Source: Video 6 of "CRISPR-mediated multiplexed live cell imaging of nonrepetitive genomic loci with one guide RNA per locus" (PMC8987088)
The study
The authors label chosen unmodified, nonrepetitive DNA sites in living human cells. Catalytically dead Cas9 and one guide RNA per site recruit many copies of a fluorescent protein, so that the positions of sites can be followed over time.

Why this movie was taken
It tests three colours at once on one stretch of DNA, the IER5L promoter to super-enhancer region (about 500 kb). Cells are HCT116/RAD21-mAID (human colon cancer line with degradable RAD21) expressing dCas9; no auxin treatment is stated for this movie. Four panels, left to right: promoter (Clover, green), mid-point (iRFP670, red), super-enhancer (mRuby2, magenta), merge. Colours are display colours; diffuse signal can be unbound fluorescent protein. Images are deconvolved maximum projections of confocal z-stacks, so depth is not visible. The printed clock runs from 0.00 to 10.00 min over 41 frames (about 15 s apart). Scale bar 5 µm.

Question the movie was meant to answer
Can three sites along one genomic region be seen together in a living nucleus, and how are they positioned relative to each other over time?

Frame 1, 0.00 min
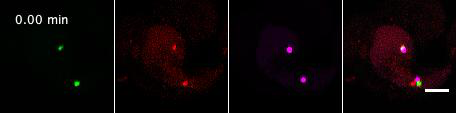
This human colon cancer cell line carries labels on three sites along about 500 kb of one chromosome region: the IER5L promoter, a mid-point and a super-enhancer. At each site, dCas9 binds without cutting, and its guide RNA recruits many fluorescent proteins (Clover, iRFP670 and mRuby2 respectively), so a nonrepetitive sequence shows as a spot. In other work, thermal motion constantly rearranges chromatin, while cohesin, which contains RAD21, extrudes loops that can bring distant enhancers and promoters closer. No auxin is stated, so cohesin is presumably intact. The movie asks whether the three sites can be seen together, and how their spacing changes over ten minutes.

Two copies of the region are labelled at all three sites, probably the two alleles of this near-diploid line. The diffuse iRFP670 and mRuby2 haze, probably unbound protein, fills a rounded nucleus and a curved area beside it, so I can't be sure both copies share one nucleus. The copy in the rounded part is compact, its spots overlapping within about half a micrometre. The other is open: promoter and super-enhancer lie roughly 0.9 µm apart, with the mid-point about 1.2 µm from each. That triangle suggests a bent fibre, although projection hides depth, and one frame cannot establish a cohesin loop.

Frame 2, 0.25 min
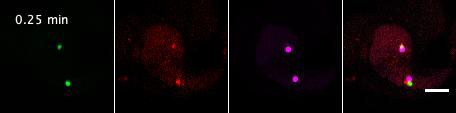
The open copy of the region, in the curved area, has been carried as a unit: all three of its sites shifted about 1.4 to 2 µm toward the rounded nucleus in 15 s. Interphase loci elsewhere usually wander only a few tenths of a micrometre in that time. Independent chromatin diffusion or a loop-extrusion step is therefore unlikely, and the surrounding nucleus probably shifted, turned or deformed. The compact copy moved only about 0.3 µm, so stage drift can't explain this. The two copies therefore don't move as one rigid body, which favours separate nuclei or a deforming nucleus without deciding between them.

Within the open copy, promoter and super-enhancer stay about 0.9 µm apart, while the mid-point now lies roughly 0.7 to 0.8 µm from each. The fibre may have relaxed locally, but if the colours were captured in sequence, such rapid travel could itself alter these gaps. The compact copy keeps its overlapping arrangement.

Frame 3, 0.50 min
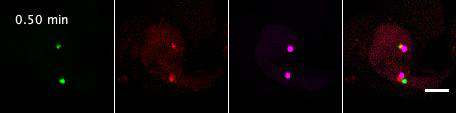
The compact copy has opened at its super-enhancer end. The super-enhancer now sits about 0.9 µm from the promoter, up from roughly 0.55 µm 15 s earlier, while promoter and mid-point still overlap. Promoter and super-enhancer moved apart in opposite directions by a few tenths of a micrometre each, which a shared shift of the nucleus would not readily produce. Thermal bending or rotation of the chromatin fibre probably explains it. Loss of a cohesin-held contact is possible, but the earlier closeness was never proof of contact.

The open copy travelled another 1.3 to 1.8 µm the same way, to where the curved area meets the rounded nucleus. The far tip of the curved area has pulled back by about 1 µm, while the rounded outline barely changed. This strengthens the case that a nuclear lobe is starting to withdraw and is carrying its chromatin with it. The copy's promoter to super-enhancer gap widened to about 1.3 µm, with the mid-point nearer the super-enhancer; because the promoter trails along the direction of travel, sequential colour capture could exaggerate that gap.

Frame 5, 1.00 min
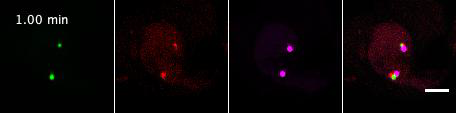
The curved area is withdrawing toward the rounded nucleus and the open copy travels with it, from the junction to the lower margin of the rounded part. In 30 s the tip pulled back about another micrometre and the lobe lost part of its mRuby2 and iRFP670 haze. The sites averaged about 1 µm of travel in the first 15 s and 0.75 µm in the next. The rounded outline shifted only about 0.2 µm, so the whole nucleus is not simply moving; a lobe emptying into the main body fits better. Tilting of an overlapping nucleus hidden by projection remains possible.

The promoter has caught up. It jumped about 1.6 µm in the first step against roughly 0.5 µm for the super-enhancer, cutting their gap from about 1.3 to 0.9 µm, where it stayed. Elastic recoil of a stretched fibre would do this, but so would a colour-timing offset shrinking as travel slows; cohesin looping isn't needed.

The compact copy mainly pivots: promoter and super-enhancer stay about 0.7–0.9 µm apart, so its earlier opening has persisted.

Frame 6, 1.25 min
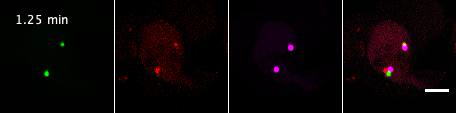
The curved area is collapsing quickly, and the open copy's transport has sped up with it. In 15 s the lobe's tip pulled back nearly 2 µm and it lost about a third of its haze, while all three sites moved about 1.3 to 1.6 µm along the lower margin of the rounded nucleus, away from the lobe. Fast carriage and fast withdrawal in the same step suggest that nuclear contents are being drawn or squeezed out of the lobe into the main body. What supplies the force, perhaps the cytoskeleton or elastic recoil of the nucleus, isn't reported here.

Simple rigid rotation in the image plane fits poorly: the compact copy barely moved, and the open triangle did not turn with the line joining the two copies. Tilting through the unseen depth remains possible.

Within the open copy, promoter and super-enhancer remain about 1 µm apart despite the fast travel, with the promoter trailing by only about 0.2 µm, so a colour-timing offset explains little of that gap. The mid-point still runs ahead of the promoter. In the compact copy, the promoter swung about half a micrometre and overlaps the mid-point more fully, while its 0.65 µm gap to the super-enhancer persists, as thermal bending would allow.

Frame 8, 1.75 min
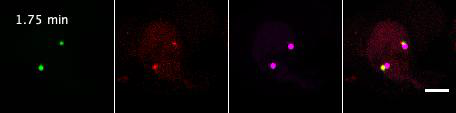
The open copy is coming to rest as the lobe finishes withdrawing. Its sites moved about 0.7 to 1.2 µm in the first 15 s, farther along the margin of the rounded nucleus, then only about 0.1 to 0.5 µm, near ordinary chromatin wandering. The curved area is now a thin, dim tail with well under half of the haze it held at 0.25 min. The far side of the rounded nucleus has meanwhile moved outward by about half a micrometre, as though the body had taken in the lobe's contents. That favours one deforming nucleus holding both copies over two separate nuclei, without proving it.

As travel slowed, the promoter closed on the mid-point, from about 0.9 µm to overlap, and the gap from mid-point to super-enhancer narrowed to about 0.75 µm. The fibre may have folded or recoiled. But the mid-point's lead over the promoter has been largest when travel was fastest and has vanished at rest, as a capture delay between Clover and iRFP670 would also produce. The promoter to super-enhancer gap, still about 0.9 µm, shows no such pattern, although its axis turned about 40°.

Both copies now share an arrangement, promoter and mid-point together with super-enhancer apart. Projected overlap doesn't prove contact.

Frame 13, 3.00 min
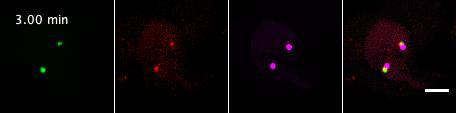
The open copy stays parked at the lower margin of the rounded nucleus and now mostly pivots, as a flexible chromatin fibre does under ordinary thermal motion. The lobe that carried it remains a thin tail. The super-enhancer ends 75 s later almost where it was, while promoter and mid-point, still overlapping, swung about half a micrometre around it. The line joining promoter to super-enhancer turned roughly 40°, mostly in one direction, while its projected length stayed about 0.8 to 1 µm. Local fibre bending or a small tilt of its surroundings would produce the swing.

With travel this slow, a delay between colours can no longer explain that gap, so the separation is probably real. It still leaves the region fairly compact: in the study's two-colour movies the same two ends stay about 0.6 to 1 µm apart in an untreated cell but 2 to 3 µm apart in an auxin-treated cell lacking RAD21. The gap here therefore fits a fold that cohesin helps to hold, even without the ends touching. A fixed colour misalignment is unlikely, because the two copies' axes point differently.

The compact copy keeps a gap of 0.7 to 0.85 µm, drifting about 0.4 µm with the rounded nucleus. Neither super-enhancer visibly joined its promoter.

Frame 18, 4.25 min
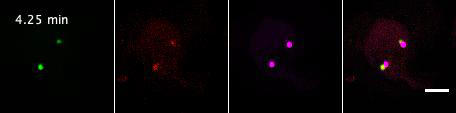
Both copies keep one arrangement for another 75 s: promoter and mid-point overlap, with the super-enhancer to one side. This is what tethered chromatin does under thermal motion: the fibre rocks, but its larger-scale fold changes little. In the formerly open copy, the promoter swung about 25° around the super-enhancer while their projected gap stayed near 0.75 to 0.95 µm. The compact copy rocked further and partly returned: its promoter swung sideways by 3.50 min, then turned back, while the gap stayed between about 0.65 and 0.8 µm. A reversible swing at nearly constant spacing looks more like bending or tilting than progressive loop extrusion, although sparse projected positions can't exclude cohesin activity.

Both copies also drifted by roughly 0.3 to 0.8 µm in a similar direction, and the edges of the rounded nucleus moved the same way by about 0.4 µm, while debris outside the nucleus stayed fixed. So the stage did not move: the nuclear body itself is shifting away from its thin tail and carrying both copies, which fits one nucleus. The early rapid transport did not resume. The weaker, patchier iRFP670 signal, possibly bleaching, makes mid-point positions less certain.

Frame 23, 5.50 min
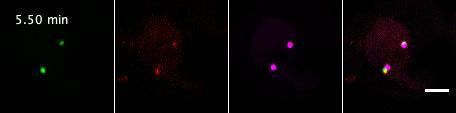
The compact copy is fluctuating between a more open and a more closed arrangement, as a flexible chromatin fibre would. Its promoter to super-enhancer gap fell from about 0.8 to 0.45 µm at 4.50 min as both ends moved toward each other, and reopened within 15 s. It then narrowed again to about 0.4 µm, where all three labels overlap, this time because the promoter swung about half a micrometre around a super-enhancer that stayed nearly still. Shared drift cannot explain such closing. Thermal bending or tilting through the unseen depth fits this reversibility best. Cohesin could still contribute, but neither approach proves contact or a loop.

The formerly open copy instead keeps its gap near 0.8 to 0.95 µm. Promoter and mid-point still overlap, and their axis with the super-enhancer turned only about 15°. After 5.00 min the whole copy moved roughly 0.6 to 0.8 µm back toward the base of the tail, without matching movement of the other super-enhancer. The tail broadened and regained some haze at about the same time, so the nuclear lobe may be refilling, far more slowly than it emptied.

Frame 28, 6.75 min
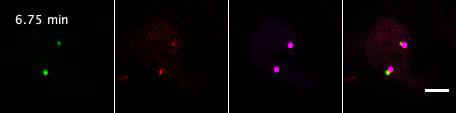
The compact copy has reopened, so its recent close approach was transient. Promoter and super-enhancer separated steadily from about 0.4 to 0.8 µm over 75 s. The promoter and overlapping mid-point moved about half a micrometre inward, while the super-enhancer shifted only about 0.1 µm. In other HCT116 cells, anchors of similar-sized domains come close about once an hour and stay close for 6 to 19 min, and between times cohesin keeps them partly extruded (PMC12695666). Such brief closeness is therefore shorter than those sustained approaches, but it says little about whether cohesin is extruding here. Thermal bending remains the simplest explanation, although tilting in depth could also widen the projected gap.

The formerly open copy keeps its spacing near 0.8 to 0.9 µm and rocks slightly, while drifting about 0.7 µm toward the slowly refilling lobe. In the last 15 s the super-enhancer and mid-point moved about half a micrometre but the promoter only about 0.1 µm, so the mid-point just separated from the promoter. This may be a real local rearrangement, but the promoter again trails the direction of travel, so a delay between colours could contribute.

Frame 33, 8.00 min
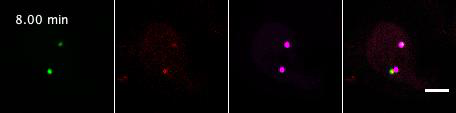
The compact copy has closed again, bringing promoter, mid-point and super-enhancer into overlap. The promoter to super-enhancer gap fell from about 0.8 µm to 0.4 µm by 7.25 min, mainly as the promoter moved outward. After 7.50 min the super-enhancer moved inward by about half a micrometre past a promoter that moved much less, so the promoter ended on its other side, still within about 0.35 µm. The sites have stayed close for at least 45 s, but this crossing looks more like fibre pivoting, or passing at different depths, than a fixed contact. Cohesin could still contribute.

The formerly open copy widened instead: its gap rose from about 0.8 to 1.1 µm by 7.50 min, then settled near 0.95 µm, while it drifted about 1 µm back toward the refilled lobe. Its axis turned about 20°, opposite to the line joining the two copies, so in-plane rigid nuclear rotation fits poorly; local deformation or tilting is likelier. At the widest point the mid-point lay between the two ends rather than on the promoter, and it only partly overlaps the promoter now. The earlier separation of the mid-point was therefore not a single flicker, although the faint iRFP670 spot limits how much to read into it.

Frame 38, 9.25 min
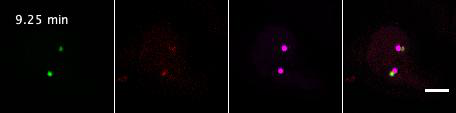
The compact copy has reopened, so the close approach seen at 8.00 min was again transient. Its promoter to super-enhancer gap rose from about 0.35 to 0.65 µm in 15 s, paused, then reached about 1 µm by 9.25 min. The super-enhancer kept moving inward past the promoter, which stayed on the outer side with the faint mid-point apparently overlapping it. The sites therefore passed one another and separated in the reverse order, as a pivoting fibre, or one tilting in depth, would do. Nothing suggests a stable cohesin-held contact, although a brief one could be missed.

The formerly open copy keeps its gap near 0.9 µm, with promoter and mid-point together again, while its axis turned about 25°. The compact copy's axis turned the opposite way after 8.25 min, favouring separate local motions over in-plane rotation of one rigid nucleus. Both copies also drifted the same way, by roughly 0.4–1 µm, and the edges of the rounded nucleus moved with them by 0.7–0.9 µm. Debris outside the nucleus stayed in place, so this is the nuclear body itself moving toward the side where its lobe lies, not the stage.

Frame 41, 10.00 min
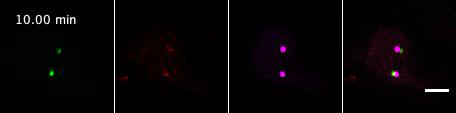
The formerly open copy has pivoted and drawn in, ending its long spell near 0.9 µm: its promoter to super-enhancer gap fell to about 0.6 µm by 9.75 min and held there 15 s later. The super-enhancer moved about 0.6 µm past a nearly stationary promoter, turning their axis by roughly 60°. Both then shifted about 0.35 µm toward the lobe together. Fibre bending, or tilting in depth, explains this; 0.6 µm is not evidence of contact.

The compact copy stays open at about 0.75–1 µm. Its faint mid-point appears nearer the super-enhancer at 10.00 min, but one noisy iRFP670 frame cannot establish a rearrangement.

Over ten minutes, three sites could be followed together in two copies, the mid-point least reliably. Each copy changed its spacing independently, and neither showed a lasting promoter–super-enhancer contact. Yet the ends never strayed beyond about 1.3 µm, and mostly stayed under 1 µm, like the untreated cell in the study's two-colour movies and well below the 2–3 µm of its RAD21-depleted cell. Cohesin therefore probably helps keep this region compact, while the second-to-minute rocking may be mostly thermal; this movie alone cannot divide the two.

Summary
In living HCT116 cells, dCas9 and one guide RNA per site gather fluorescent proteins at the IER5L promoter, a mid-point and a super-enhancer, so a flexible 500 kb chromatin fibre can be followed. Two copies, probably alleles, carried all three labels.

One copy began in a curved lobe beside the rounded nucleus. From 0.25 to 1.75 min the lobe withdrew to a thin tail, and between 0.00 and 1.75 min the copy was carried about 7–8 µm to the rounded nucleus's lower margin, far faster than chromatin wanders. Its promoter and mid-point came together by 1.75 min, with the super-enhancer usually 0.8–1 µm away until this narrowed to about 0.6 µm by 9.75 min. After about 5 min the lobe partly refilled and the copy drifted back toward it.

The other copy began compact and opened by 0.50 min. It then closed and reopened: near 0.4–0.45 µm at 4.50 and 5.50 min, 0.8 µm at 6.75, about 0.35 µm at 8.00 and 1 µm at 9.25. Thermal bending or tilting in depth probably explains this rocking.

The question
Yes, with limits. All three labels are visible together at both copies at 0.00, 1.00 and 3.00 min. Both probably share one deforming nucleus, though no nuclear-envelope marker proves it. The mid-point becomes unreliable as iRFP670 fades, probably by bleaching (6.75 and 10.00 min). The sites stayed within about 1.5 µm of each other, but their arrangement changed. Promoter and mid-point often overlapped while the super-enhancer lay apart (3.00 min), and promoter to super-enhancer gaps ranged from about 0.3 to 1.3 µm. Lasting contact was not seen, yet these gaps resemble the untreated cell in the study's two-colour movies (about 0.6–1 µm) rather than the RAD21-depleted one (2–3 µm), so cohesin probably keeps the region compact. Projection hides depth, 15 s sampling misses brief events, and fast travel could distort gaps between colours captured in sequence.

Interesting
1. A nuclear lobe withdrew in under two minutes and one copy went with it, while the other barely moved. The far side of the rounded nucleus moved outward meanwhile, as if taking in the lobe's contents, and debris outside stayed fixed, so the stage did not move. I am confident of both movements, fairly confident they are linked, unsure of the force. Image a nuclear-envelope marker and DNA in 3D, then perturb actin or microtubules.

2. The mid-point often sat with the promoter rather than between the two ends. The promoter half may fold more compactly here. Confidence is low: the label fades, and in the study's other three-colour movie the mid-point lay more often nearer the super-enhancer. During the early transport the mid-point's lead over the promoter grew with speed, so colour timing may also have opened the initial triangle. Test with 3D tracking, simultaneous colours, swapped labels and multiplexed FISH.

3. One copy repeatedly closed and reopened, while the other held near 0.9 µm for most of the movie. The alleles may differ in cohesin loading or tethering, or simply in orientation. The difference is visible; its cause is uncertain. In other HCT116 domains, sustained close approaches last 6–19 min and occur about once an hour (PMC12695666), so ten minutes of two copies is a small sample. Track many allele pairs in 3D, with and without RAD21 depletion, alongside nascent IER5L RNA.

